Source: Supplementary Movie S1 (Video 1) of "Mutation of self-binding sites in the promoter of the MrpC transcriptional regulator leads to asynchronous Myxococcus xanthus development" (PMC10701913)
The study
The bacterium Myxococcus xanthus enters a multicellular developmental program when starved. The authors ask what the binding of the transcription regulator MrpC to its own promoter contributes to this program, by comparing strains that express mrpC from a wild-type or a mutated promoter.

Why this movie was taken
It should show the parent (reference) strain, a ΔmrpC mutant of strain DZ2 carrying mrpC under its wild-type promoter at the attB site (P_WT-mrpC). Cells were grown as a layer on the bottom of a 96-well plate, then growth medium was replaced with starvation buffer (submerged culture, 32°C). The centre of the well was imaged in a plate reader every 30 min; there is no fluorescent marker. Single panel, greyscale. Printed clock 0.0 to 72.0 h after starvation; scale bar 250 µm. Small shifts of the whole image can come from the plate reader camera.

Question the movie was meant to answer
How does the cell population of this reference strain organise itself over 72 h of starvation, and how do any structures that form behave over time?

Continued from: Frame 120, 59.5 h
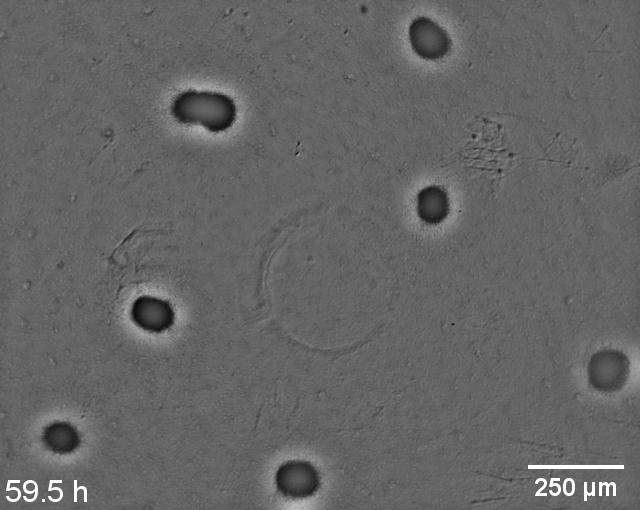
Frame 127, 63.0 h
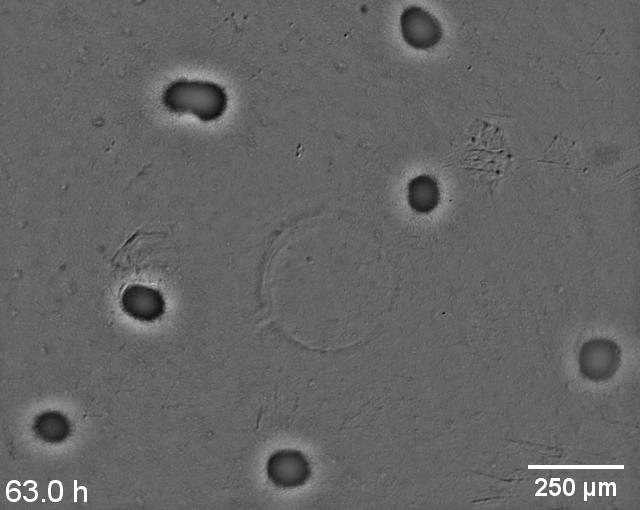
The cells keep all seven mounds for another 3.5 h: none forms, fails, splits or fuses, and the upper-left mound keeps its notch and its length of about 170 µm. The one slight change is in the mound near the top right, which broadens by about 3 µm across its short axis; its cells or matrix may be relaxing outward. The mounds hold nearly still until 62.5 h, then shift together by about 30 µm with their spacing intact, which is a common offset rather than gliding. Aggregation therefore looks finished in this field. Any rods still moving inside hardly reshape the mounds, probably because matrix and spores hold them, although quiet packed rods would look the same.

The failed upper right-edge mound still leaves a pale, rounded patch, which travels with the survivors and now separates from a stationary streak that had crossed it. Nearly 30 h after that mound lost its core, its cells or matrix have neither fully dispersed nor aggregated again. Peripheral rods may remain between the mounds, but they build nothing new.

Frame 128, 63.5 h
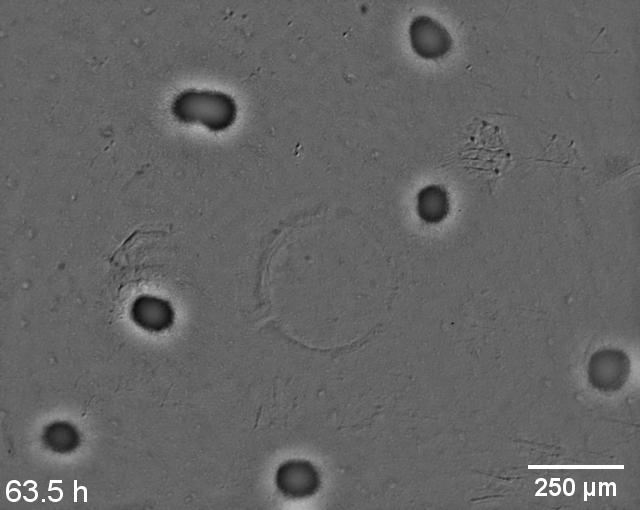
The cells keep their seven mounds unchanged for another half hour: none forms, fails, splits or fuses, and the upper-left mound holds its notch and its length of about 170 µm. All seven shift together by about 35 µm with their spacing intact, much faster than the mounds could plausibly migrate independently, so this is a common offset. The fruiting bodies keep their shapes through it, as expected if matrix and probably spores hold the cells together, although quiet packed rods remain possible.

The lone speck and the pale remnant of the failed mound travel with the survivors. The remnant now lies against a stationary streak again, so its fainter look is probably overlap rather than renewed dispersal. The left-central mound leaves behind the streaks that had touched its upper flank, which again argues that they are not loosely held cells. Some small dark spots also stay put, so not every spot between the mounds can be counted as a cell clump.

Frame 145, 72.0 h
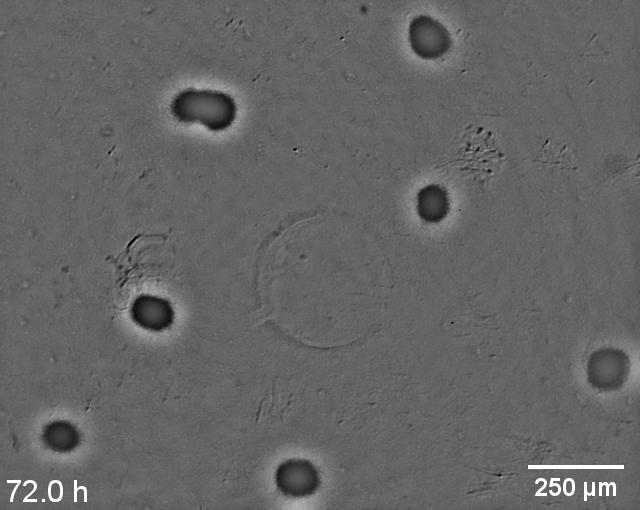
The cells end the 72 h with the same seven mounds, and the population is developmentally settled. None forms, fails, splits or fuses over these 8.5 h. The upper-left mound keeps its notch and its length of about 170 µm, the lower right-edge mound stays paler, and all return from a small common offset. The mound near the top right goes on broadening by another few micrometres to about 121 by 97 µm, so a settled fruiting body can still relax slightly. In other work, DZ2 in submerged culture had formed over half of its final spore number by 72 h (PMC3236237). Spores packed in matrix would explain the nearly fixed shapes, though quiet packed rods are not excluded here.

The pale remnant of the failed mound persists but does not re-aggregate. The arc by the left-central mound darkens and the upper-right strands break into specks, but another well shows the ring, strands and specks developing at matching places. These are slow changes in the light path, not cells.

Overall, this strain waits about 22 h, aggregates abruptly, sheds weak mounds by about 34 h, then remodels and locks the survivors in place, probably reflecting normally regulated MrpC.

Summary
Starved *M. xanthus* cells glide, signal by contact and adhere to build fruiting bodies; in other work this needs MrpC and FruA. Here the cells began as an even layer with clumps about 40–50 µm across, inherited from growth. The layer turned faintly patchy for the first 2 h or so and evened out, while the clumps lost their fringes over about 3 h and then slowly faded. Little else changed until about 22 h. By 26.5 h the cells had gathered into roughly ten irregular mounds, some over clumps and others between them. From 27 to 31.5 h they drew in ragged ends and rounded most mounds, probably through adhesion and crowding. Weak aggregates failed between 28 and 34 h, leaving seven. The upper-left mound advanced, became notched from about 33 h and lengthened to about 170 µm by 37 h, while most others kept shrinking in outline. Mound centres darkened from about 35 to 46 h, and the shapes then held almost unchanged to 72 h. This fits maturation with spores and matrix, although neither was resolved.

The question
The movie answers the question clearly for mound formation and fate in this field, and only partly for the cells. The population waits, aggregates abruptly (0.0 against 26.5–27.5 h), loses weak mounds, remodels the survivors and then becomes stationary (38.0, 58.5 and 72.0 h).

The upper-left mound's centre moved about 65–70 µm relative to the others between 27.5 and 38.0 h. Most other survivors moved 10–20 µm; the lower right-edge one shifted more, about 45 µm, but it lost a one-sided fringe and is cut by the field edge. From 47 h no mound moved measurably relative to the others, and the later shared jumps are offsets. Ring, strands and specks between the mounds recur in another well at matching places and are optical.

The movie does not show single cells, spores, MrpC levels or the role of promoter binding; that needs the mutant-promoter strain and replicate wells. In two other wells of the study, whose strains the files do not state, loose groups appear beside the mounds and keep moving or changing shape long after mounds form; this well shows nothing like that.

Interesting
1. The upper-left mound moves, becomes notched and then stays fixed. It first retracts its tail; later its leading end advances about 60 µm between 32 and 37 h and its footprint grows by about a fifth. Unequal cell gain and loss at its two ends could move it before matrix or spores lock its shape. The displacement is fairly certain, the cause is not. Sparse fluorescent cells tracked in 3D, with a spore marker, would test this.

2. Aggregates fail at different stages: the top-left one rounds before fading, and the upper right-edge one leaves a pale remnant to 72 h. Survival may depend on cell number or on competition with neighbours. The loss is certain; the fate of the cells is unknown. Photoconverting cells in one mound, with a lysis dye, would separate departure from death.

3. Mound centres darken largely in step over about ten hours, while the outlines of most mounds are still shrinking. This could report sporulation on a shared clock, but dome height or focus could also cause it. I am confident of the dimming and only moderately of a maturation link. Confocal stacks with a spore reporter, plus timed counts of heat- and sonication-resistant spores, would test it.

